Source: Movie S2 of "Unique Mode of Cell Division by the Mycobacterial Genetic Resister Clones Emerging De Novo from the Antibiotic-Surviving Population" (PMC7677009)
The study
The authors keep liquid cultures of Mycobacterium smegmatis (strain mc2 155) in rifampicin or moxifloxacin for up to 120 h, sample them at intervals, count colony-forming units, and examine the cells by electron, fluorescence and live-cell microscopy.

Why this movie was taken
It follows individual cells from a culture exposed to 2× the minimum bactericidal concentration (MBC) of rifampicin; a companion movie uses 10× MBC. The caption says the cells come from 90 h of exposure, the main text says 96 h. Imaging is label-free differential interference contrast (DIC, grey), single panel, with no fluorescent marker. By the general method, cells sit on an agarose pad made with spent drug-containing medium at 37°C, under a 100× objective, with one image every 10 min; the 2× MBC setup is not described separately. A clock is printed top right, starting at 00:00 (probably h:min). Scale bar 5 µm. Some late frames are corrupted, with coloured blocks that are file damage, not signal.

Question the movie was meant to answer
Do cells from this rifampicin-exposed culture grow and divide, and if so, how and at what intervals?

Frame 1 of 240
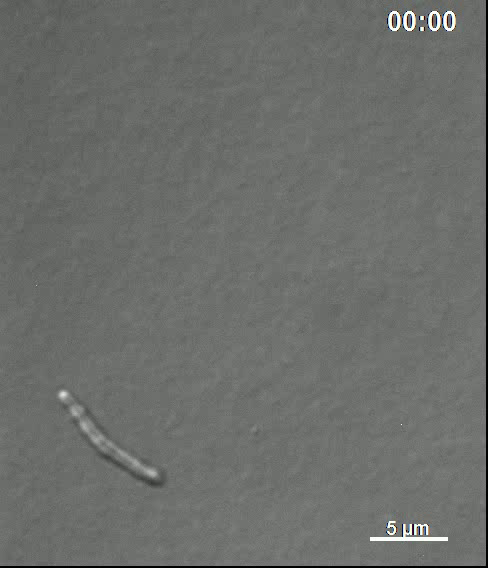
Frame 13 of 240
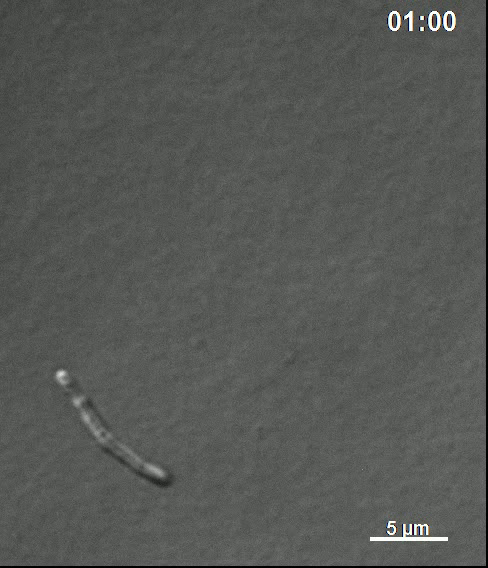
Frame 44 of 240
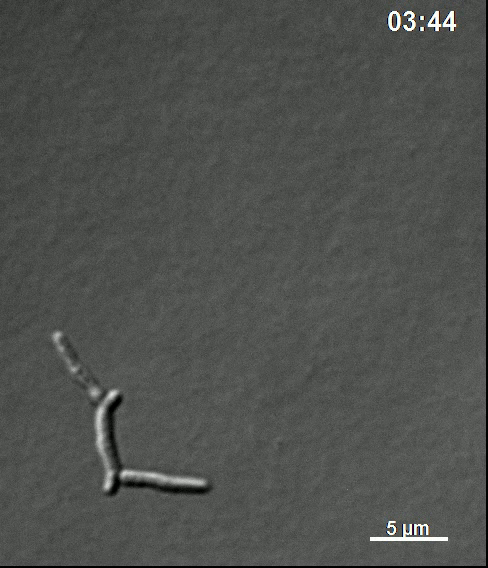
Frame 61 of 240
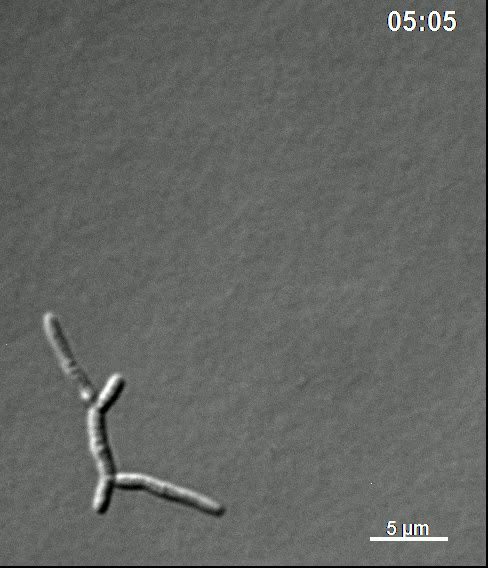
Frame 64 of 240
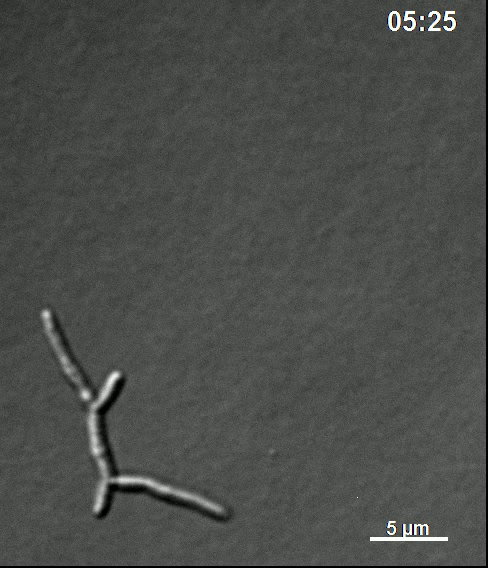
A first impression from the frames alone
One rod becomes three cells almost at once, at two unevenly placed sites. Seen: the founder is about 12 µm and unfolded at 02:21. At 02:41 it has a sharp fold near mid-cell and a shallower one at the bead. All three parts later grow as separate rods. Known: a typical drug-free M. smegmatis cell makes one septum and snaps once. Inference: the founder already held at least two finished or nearly finished septa, so wall growth and septation ran ahead of cell separation during or just after rifampicin. A survivor that fragments would release several cells from one colony-forming unit, so CFU counts could understate the number of viable compartments.

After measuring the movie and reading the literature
One long rod breaks into three cells
A long mycobacterium from a rifampicin-treated culture hinges at two places within one 20-minute gap between pictures and becomes three growing rods, which is the multi-site division that the source paper already reports.

What cannot be tested comes first. There is no septum or DNA marker, no unexposed time-lapse, and images are 20 min apart. Closed septa, drug causation and exact order are therefore inference.

The observation holds for 1 of 1 founder in this movie. The rod grows from 9.1 to 12.6 um in 2 h 21 min. Between the consecutive exposures 02:21 and 02:41, the mid-rod curve of 32 degrees becomes a 79 degree fold, and the bead site goes from straight to 29 degrees. Both changes exceed the 4-6 degree reading error. The pieces are about 3.4, 4.8 and 4.8 um. New poles slip past their neighbours over the next hour and all three pieces grow. 'Almost at once' means within 20 min for hinging, and up to about an hour for visible separation. The bead hinge may be recoil from the fold.

The idea that division sites were ready before separation is partly supported. A bead near the upper site is visible from the first image, and a dark line just below it is visible at 02:21, before any bend. I tested whether the bead dates the site. The strongest contrast dip lies just above the bead in 6 of 8 exposures, whereas the break falls just below it, where the dip is weak. The mid-rod dip cannot be told from the effect of curvature in DIC. So one site was probably prepared in advance; how far ahead is not shown, and the other site's history is unknown. M. smegmatis separates in milliseconds once septated, which fits.

Several sites per founder occur in 3 of 3 founders across three drug-exposed movies. Opening within one imaging step occurs in 2 of 3 (S1 and S2); in S3 the sites change stepwise. A later cell in this movie opened its two sites about 40 min apart. Synchrony is thus not a rule.

The paper already claims this. It describes multiple consecutive constrictions in Movie S2, and Fig. S6F lists its first interval as 20 min. Fig. 5 annotates the Movie S1 case. TEM and AFM show or suggest multiple septa, and Fig. 8 ties fragmentation to CFU spurts. CFU controls, though not time-lapse, show no spurts in natural resisters or unexposed cultures. Starved M. smegmatis also septates before separating, with a CFU rise. Nothing substantial is left as new.

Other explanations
(a) Only the fold fractured by 02:41; its recoil bent the weak bead site, which parted 20-60 min later (about 40% for this order; still three cells). For: shallow bend, later side-slip. Against: the bend persists and the poles are offset by frame 39.
(b) The founder was already septum-separated sisters end to end, one of which then divided (about 35%; overlaps the best explanation). For: bead at time 0, later DIC contrast difference. DIC cannot separate this from one cell with a finished septum.
(c) The second septum was built only after the first fracture (about 8%). For: no septum marker, break plane only faint early. Against: a dark line below the bead precedes both hinges.
(d) Splice, drift or compression artefact (under 2%). Against: the geometry lasts for hours; the 02:21 and 02:41 exposures are clean.
(e) Long unexposed cells do this equally often: not excluded by time-lapse. Indirectly against: untreated cells almost never hold more than 2 nucleoids, and natural resisters in drug and unexposed cultures show no CFU spurts.

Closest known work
PMC7677009 (source, opened): same movie, same claim. Left over: only the bead's early presence and the finer timing of two hinges.
PMC4909757 (opened, passages): starved M. smegmatis forms septated cells with 2-4 nucleoids that separate into small cells, CFU rising 3-4 fold. Same: septation before separation, CFU rise on fragmentation. Differs: starvation, stained samples rather than this drug exposure.
PMC5005932 (opened, passages): that programme needs Rel.
PMC4999543 (opened, passages): drug-free M. smegmatis snaps in about 10-20 ms after septation, V-shaped or straight; explains abrupt and shallow hinges, but the passages read describe one site.
PMC5430687 (abstract in search only): ami1 deletion gives chains that cannot complete division.

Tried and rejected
Automatic tracing of bends in S2: fine for length, noisy at the bead because of focus changes; replaced by landmarks with simulated error. The same tracer finds the S1 hinges (images 16 and 18), though it missed one of them at image 17. Straightened contrast profiles as a septum test: rejected, because there are 5-7 dips per cell and they depend on focus and orientation. My earlier statement that the bead dates a division site by over 2 h is withdrawn: the bead is adjacent to the break, not on it. Splice at frames 28-32: none. Searches for an independent report of rifampicin-exposed mycobacteria breaking into several cells returned only the source paper.

